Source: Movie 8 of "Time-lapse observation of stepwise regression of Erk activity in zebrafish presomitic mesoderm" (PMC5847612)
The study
The authors express a FRET-based Erk biosensor in living zebrafish embryos to follow Erk activity, downstream of FGF signalling, in the presomitic mesoderm (PSM), the tissue that is segmented into somites. They compare control embryos with embryos whose segmentation clock is disrupted.

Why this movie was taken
It shows a clock-deficient embryo (her1 and her7 morpholinos), used to time changes in Erk activity and measure somite size. Biosensor mRNA was injected at the one-cell stage; the sensor is nuclear. Embryos were mounted laterally and imaged by confocal microscopy (z-stacks) from about the 8-somite stage at 28.5 °C. Both panels show the same embryo's FRET/CFP ratio, a readout of Erk activity, from red (high) to blue (low): left, 8-colour intensity-modulated map; right, 3-colour map in which white is intermediate. Dots (white left, green right) are cells the authors marked and tracked. Frames are 5 min apart; the printed clock (h:min) runs from 00:00 to 02:15. No scale bar is visible in the frames checked.

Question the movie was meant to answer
How does the pattern of Erk activity change over time in a clock-deficient embryo, and how do these changes relate to somite size?

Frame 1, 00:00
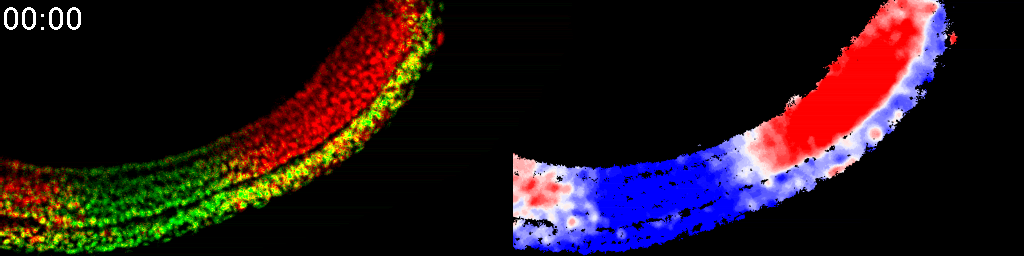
The presomitic mesoderm (PSM) matures from the tailbud, here toward the upper end of the curve, to the somites at the other end. From other work, FGF made posteriorly activates Erk and keeps PSM cells immature. As the tail grows away, anterior cells lose Erk activity and become competent to form a somite, while oscillating Her1 and Her7 repressors normally set when each group of cells segments. Both are knocked down here, so the experiment asks how the Erk-off boundary retreats tailward without a working clock, smoothly or in steps, and whether its advances match somite size.

At the start, the posterior PSM holds uniformly high Erk activity, although saturation of the three-colour map could hide a gradient within it. The close-up shows activity falling through intermediate values over roughly six cells, about a somite's length, into a long low-Erk domain, so morphant cells can still form an on-off border, presumably because FGF signalling itself persists. Mesoderm farthest from the tail is active again, probably in recently formed somites, which are Erk-active in intact zebrafish embryos (PMC6337290). In the authors' inhibitor movie, blocking FGF receptors lowers both this domain and the posterior one, so it probably uses a local FGF supply. The outer strip, probably neural tube, has lower, patchier activity and is separated sharply from the PSM, so Erk activity is tissue-specific. One frame cannot reveal how the border moves.

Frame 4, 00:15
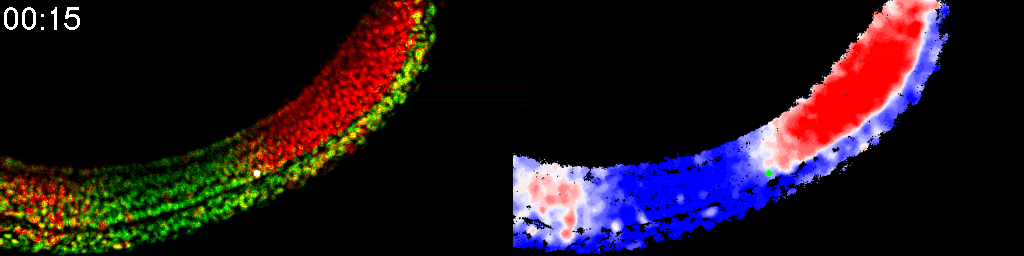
The Erk-off border begins to retreat tailward as cells at the anterior edge of the high-Erk domain lose activity. It holds almost still for the first five minutes, then moves back slightly by 00:10 and more clearly by 00:15, by roughly two or three cell diameters in all. The cell marked at the border, beside the neural tube, barely shifts between 00:10 and 00:15, while high activity withdraws from its tailward side. The border therefore moves mainly because cells switch Erk off in place, not because cells carry it along. Probably FGF input has dropped below what sustains Erk in these cells.

A pause followed by an advance hints at a step, but one short advance cannot exclude a smooth, noisy retreat. The posterior PSM also becomes slightly mottled and neighbouring neural tube activity falls, so a broader decline or focus drift may contribute. In the reactivated mesoderm far from the tail, peak activity weakens while its tailward edge advances by two or three cells, so this domain is already on the move.

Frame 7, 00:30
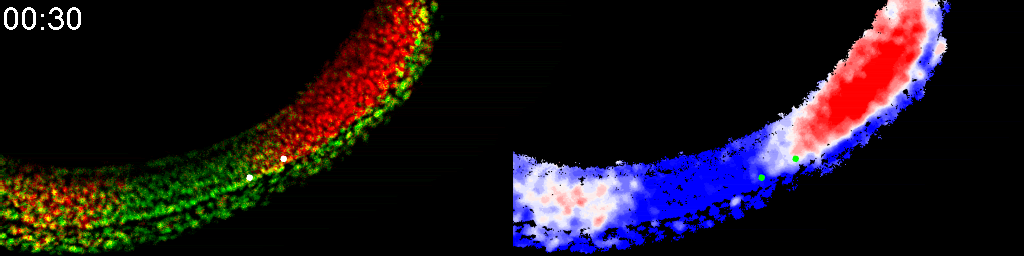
Erk now switches off in a cohort of cells at the anterior edge of the high-activity domain. The first marked cell, at the old border, drifts about one cell diameter away from the tail. The mesoderm just tailward of it falls from high through intermediate by 00:25 to moderately low by 00:30. The second marked cell appears beside the new border, about five nuclei from the first and 20 minutes after it. In a companion movie of this embryo, these two cells belong to rows traced back from the two boundaries of somite 13, so the authors read this interval as one advance setting out one somite.

The retreat itself is graded. Both the low-Erk edge and the high-activity edge move tailward by two or three cells, the low edge closing on the first marked cell from its headward side, and cells nearer that marker fall before cells nearer the second. This does not separate a step from a sliding border. Her1/Her7 oscillations may still be dispensable for such shutdown, perhaps setting its timing instead.

Activity also dips along the PSM margins and in the neural tube, so broader decline or focus drift may contribute. In the reactivated somite region, activity spreads tailward.

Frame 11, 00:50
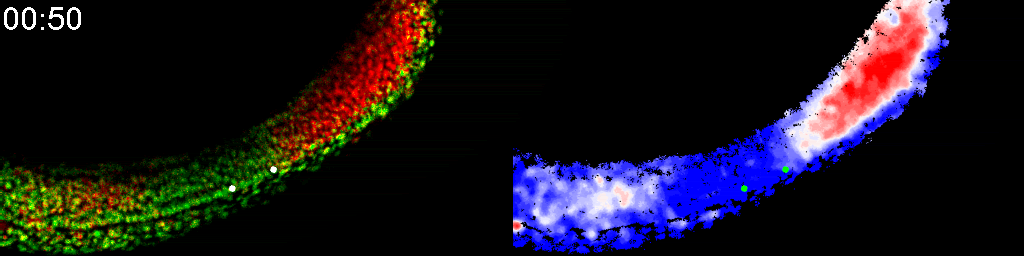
The cohort between the two marked cells finishes switching Erk off. Its remaining intermediate activity drops to mostly low by about 00:40 to 00:45, cells near the first marker falling before those near the second, and the fully low edge reaches the second marked cell by about 00:50. That edge slows after 00:40, to well under a cell per five minutes, but intermediate activity keeps receding tailward at about a cell per frame, so this is a weak step at most. The second cell drifts slightly away from the tail with its tissue, so the shutdown again happens in place. Without Her1/Her7, cells still complete an Erk shutdown of about one marked interval, but here it looks like a wave passing through the cohort more than a simultaneous switch.

The high-activity core keeps shrinking and paling, even toward the tail, so falling posterior Erk or focus drift still complicates the high-side edge. At the opposite end, reactivation advances tailward into previously low cells even as its strongest patches weaken. The low-Erk window therefore shifts tailward through the tissue, as expected if each cell passes through high, low and reactivated states as it matures.

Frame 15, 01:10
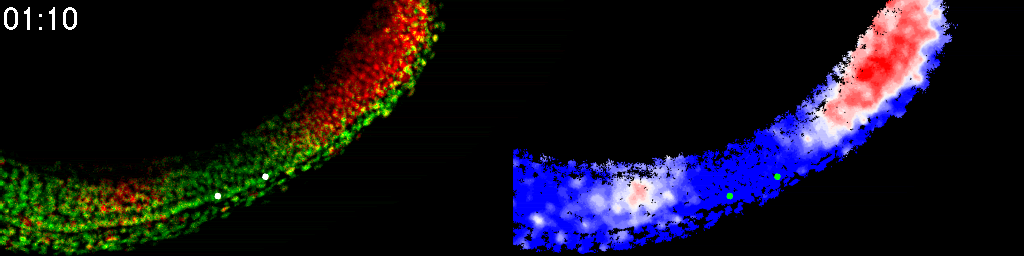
The Erk border advances past the second marked cell and then stops. Around 00:55 to 01:00 the low edge moves tailward by about two cells as tissue just beyond that marker goes low. It then stays put through 01:10. High activity behind it keeps receding slowly, more on the side facing the yolk and beside the neural tube than in the centre, leaving a widening belt of intermediate to moderately low cells. An advance followed by a hold while the next cells dim fits a stepwise retreat without Her1/Her7 better than the earlier, smoother shutdown did. The hold is short, however, and the advance covers less than one marked interval.

In the somite region, reactivation keeps advancing tailward, although the marked cells drift the other way, so previously low cells are probably switching on. The low-Erk window narrows on that side. Farther from the tail, activity falls sharply around 00:55 to 01:00, leaving a compact active patch. Nuclei remain visible there, so reactivation is probably transient.

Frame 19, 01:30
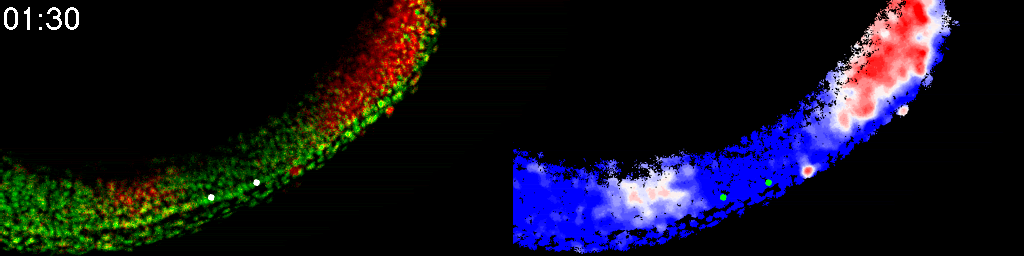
The second PSM cohort now switches Erk off. The low edge stays where it was until about 01:20. Intermediate activity then withdraws, and the cells tailward of the second marked cell go low between 01:25 and 01:30, while the anterior edge of the high-Erk domain stays nearly still, so the border sharpens again. That marked cell drifts slightly away from the tail, and the low edge now lies roughly one and a half marked intervals beyond it. A hold of about 20 minutes followed by an advance of about one interval is the clearest step so far. Without Her1/Her7, cells are probably still turning declining FGF input into a fairly abrupt Erk-off state, although no new cell is marked, so the step's end remains provisional.

In the somite region, the reactivated patch widens tailward toward the first marked cell, while cells on its headward side become more uniformly low. Nuclei remain visible there, favouring a transient, travelling reactivation over focus loss. Isolated high-ratio cells appear along the outer margin by 01:30, one brightening since about 01:15 to 01:20. They could be dividing or dying cells rather than sites of FGF signalling.

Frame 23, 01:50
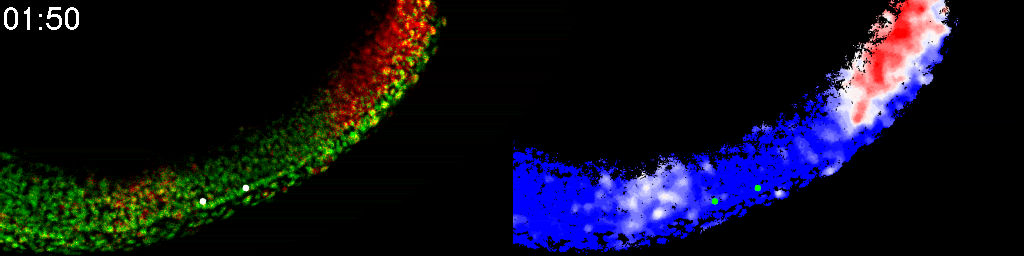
The border slows after the second shutdown. Residual activity in that cohort fades to scattered low patches, while the high-Erk tip moves tailward by only a cell or two. Behind it, the next PSM cells dim: between 01:30 and 01:45 the broad high-activity front pales to intermediate, narrowing to a tapered core by 01:50. Part of the growing gap from the second marked cell reflects that cell's continued drift away from the tail. This resembles the dimming before the previous step, so a third may be starting without Her1/Her7, but uneven loss across the PSM makes its edge hard to define.

In older mesoderm, the reactivated patch loses its strongest activity and breaks into intermediate clusters, while its tailward side creeps closer to the first marked cell. This supports transient, travelling reactivation.

The isolated high-ratio cell nearest the border fades within five minutes, and the other by 01:45. Such brief signals fit division, since mitotic kinases can affect some Erk sensors, though cells leaving focus remain possible.

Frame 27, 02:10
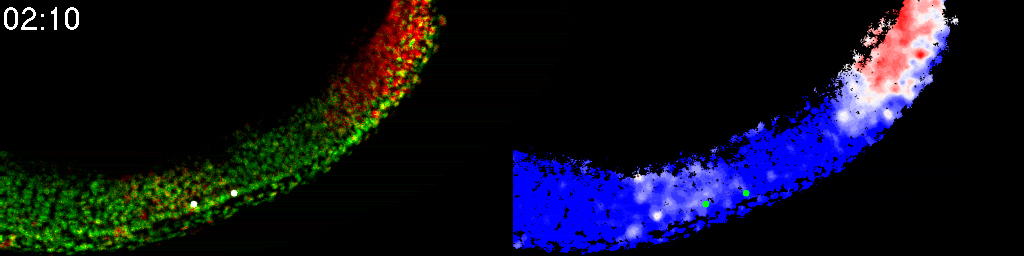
The third PSM cohort now loses high Erk activity. The tapered high-activity tip holds its place until 02:00, then drops to intermediate by 02:05 and stays so at 02:10. Just anterior, the second cohort's residual patches largely clear, while the fully low edge barely moves. High-activity loss thus again precedes low-edge advance, which fits a third step starting without Her1/Her7. However, this cohort is not yet low, and the core also pales toward the tail, so general decline or focus drift could contribute.

In the somite region, weak reactivation passes the first marked cell and nears the second by 02:10, as its headward side goes low. The marked cells drift away from the tail, so tissue movement cannot explain this spread. The cohort between them, which switched off by about 00:45, is now weakly active again, direct support for a high, low, then reactivated sequence in the same tissue. In the control movie reactivation reaches the corresponding cohort too, and far more strongly, so it is a normal part of maturation and does not need Her1/Her7. Since the authors' FGF-receptor inhibitor lowers somite activity as well, it probably reflects a local FGF supply, not the posterior one.

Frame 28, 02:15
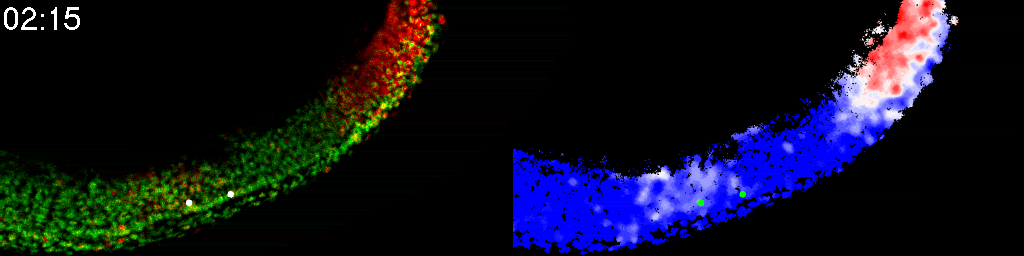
The third PSM cohort keeps losing Erk activity, but the movie ends before it switches fully off. Its anterior cells dim from intermediate toward moderately low, while the fully low edge stays nearly still. High activity recovers slightly in the core just behind them, a rise no larger than earlier five-minute flicker. Across the whole movie the posterior PSM has paled steadily, the neural strip has dropped early, and sensor signal has dimmed, so a tissue-wide decline, biological or optical, remains likely. The lone brighter cell within the low domain shows how variable single cells are.

In the somite region, reactivation persists weakly around the first marked cell and up to the second, as both drift slightly farther from the tail.

Overall, Erk retreats tailward without Her1/Her7 oscillations, assuming the knockdown is effective. The first cohort goes low as a graded wave, the second after a clear hold, and the third is unfinished, so the retreat mixes smooth and stepwise phases. Clear somite boundaries are not visible here, but a companion movie traces the marked cells from the two boundaries of somite 13. The interval between them, 20 minutes of border movement, therefore became one somite's length. In intact embryos the clock probably regulates the timing and regularity of these advances.

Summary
Posterior FGF signalling is known to keep PSM cells Erk-active and immature; as the tail grows away, cells switch Erk off and become competent to form a somite. In this her1/her7 morphant, high posterior Erk still meets a low domain at 00:00, across roughly six cells. Cells begin losing activity there from about 00:10. The cohort between the marked cells goes low in head-to-tail order, mostly by 00:45, and the low edge reaches the second cell by about 00:50. The border moves on at 00:55 to 01:00, holds until about 01:20, then advances quickly as a second cohort goes low by 01:25 to 01:30. Residual activity clears until about 01:50. A third cohort dims after 01:30 but is unfinished at 02:15. The marked cells drift away from the tail as the border retreats toward it, so cells switch off largely in place. In the somite region, Erk reactivation travels tailward and weakly includes the first cohort by 02:10. The high-Erk domain shrinks, pales and becomes patchier.

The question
Partly answered. Erk retreats without Her1/Her7, partly smoothly and partly in steps: graded shutdown from 00:10 to 00:50, a short advance by 01:00, a hold to 01:20, a fast advance by 01:30, and slower loss afterwards. The authors' border cells mark advances at 00:10 and 00:30, 20 minutes apart, against 30 minutes in their control. Their border arrowheads in a companion movie of this embryo shift again near 00:55 to 01:00, 01:25, 01:40 and 01:55, so the intervals are uneven, about 15 to 30 minutes. By 02:15 low tissue reaches nearly three marked intervals beyond the second cell. Irregular timing agrees with the group's model and imaging, in which noise drives irregular shifts without the clock (PMC6361423). For size, another companion movie shows that the marked cells are boundary cells of somite 13, so the 20-minute interval became one somite. Its final length on the image is about 16% shorter than the control pair's, if magnifications match. One somite per embryo suggests that shorter intervals give shorter somites but cannot establish it.

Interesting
1. Erk reactivates as a travelling, transient band. The first cohort is low by 00:45 and weakly active by 02:10, while the headward side goes low. The control shows the same band, much stronger, so it does not need the clock, and the authors' FGF-receptor inhibitor lowers somite activity, so local FGF is a likely cause. I am sure of the movement, not of why it is weaker here. Test by tracking single cells, staining for phospho-Erk in several morphants and mapping FGF ligands.

2. Cells pass through intermediate activity before going low, most clearly when the low edge holds from 01:00 to 01:20 while cells behind it dim, then catches up. Shutdown may have two phases, a graded decline followed by a threshold-like switch. Moderately sure; averaging unsynchronised cells, or tissue-wide decline, could look similar. Test with single-cell ratio traces and timed, partial FGF inhibition.

3. The high-Erk core shrinks and pales throughout, while the control's stays saturated. FGF supply may decline, or clock loss may desynchronise neighbours. Low confidence, because the neural strip's ratio falls early, sensor signal fades, and injected sensor mRNA varies between embryos (PMC6337290). This decline may also exaggerate the border's retreat. Test with depth-matched controls, a phosphorylation-dead sensor and fgf8 staining.

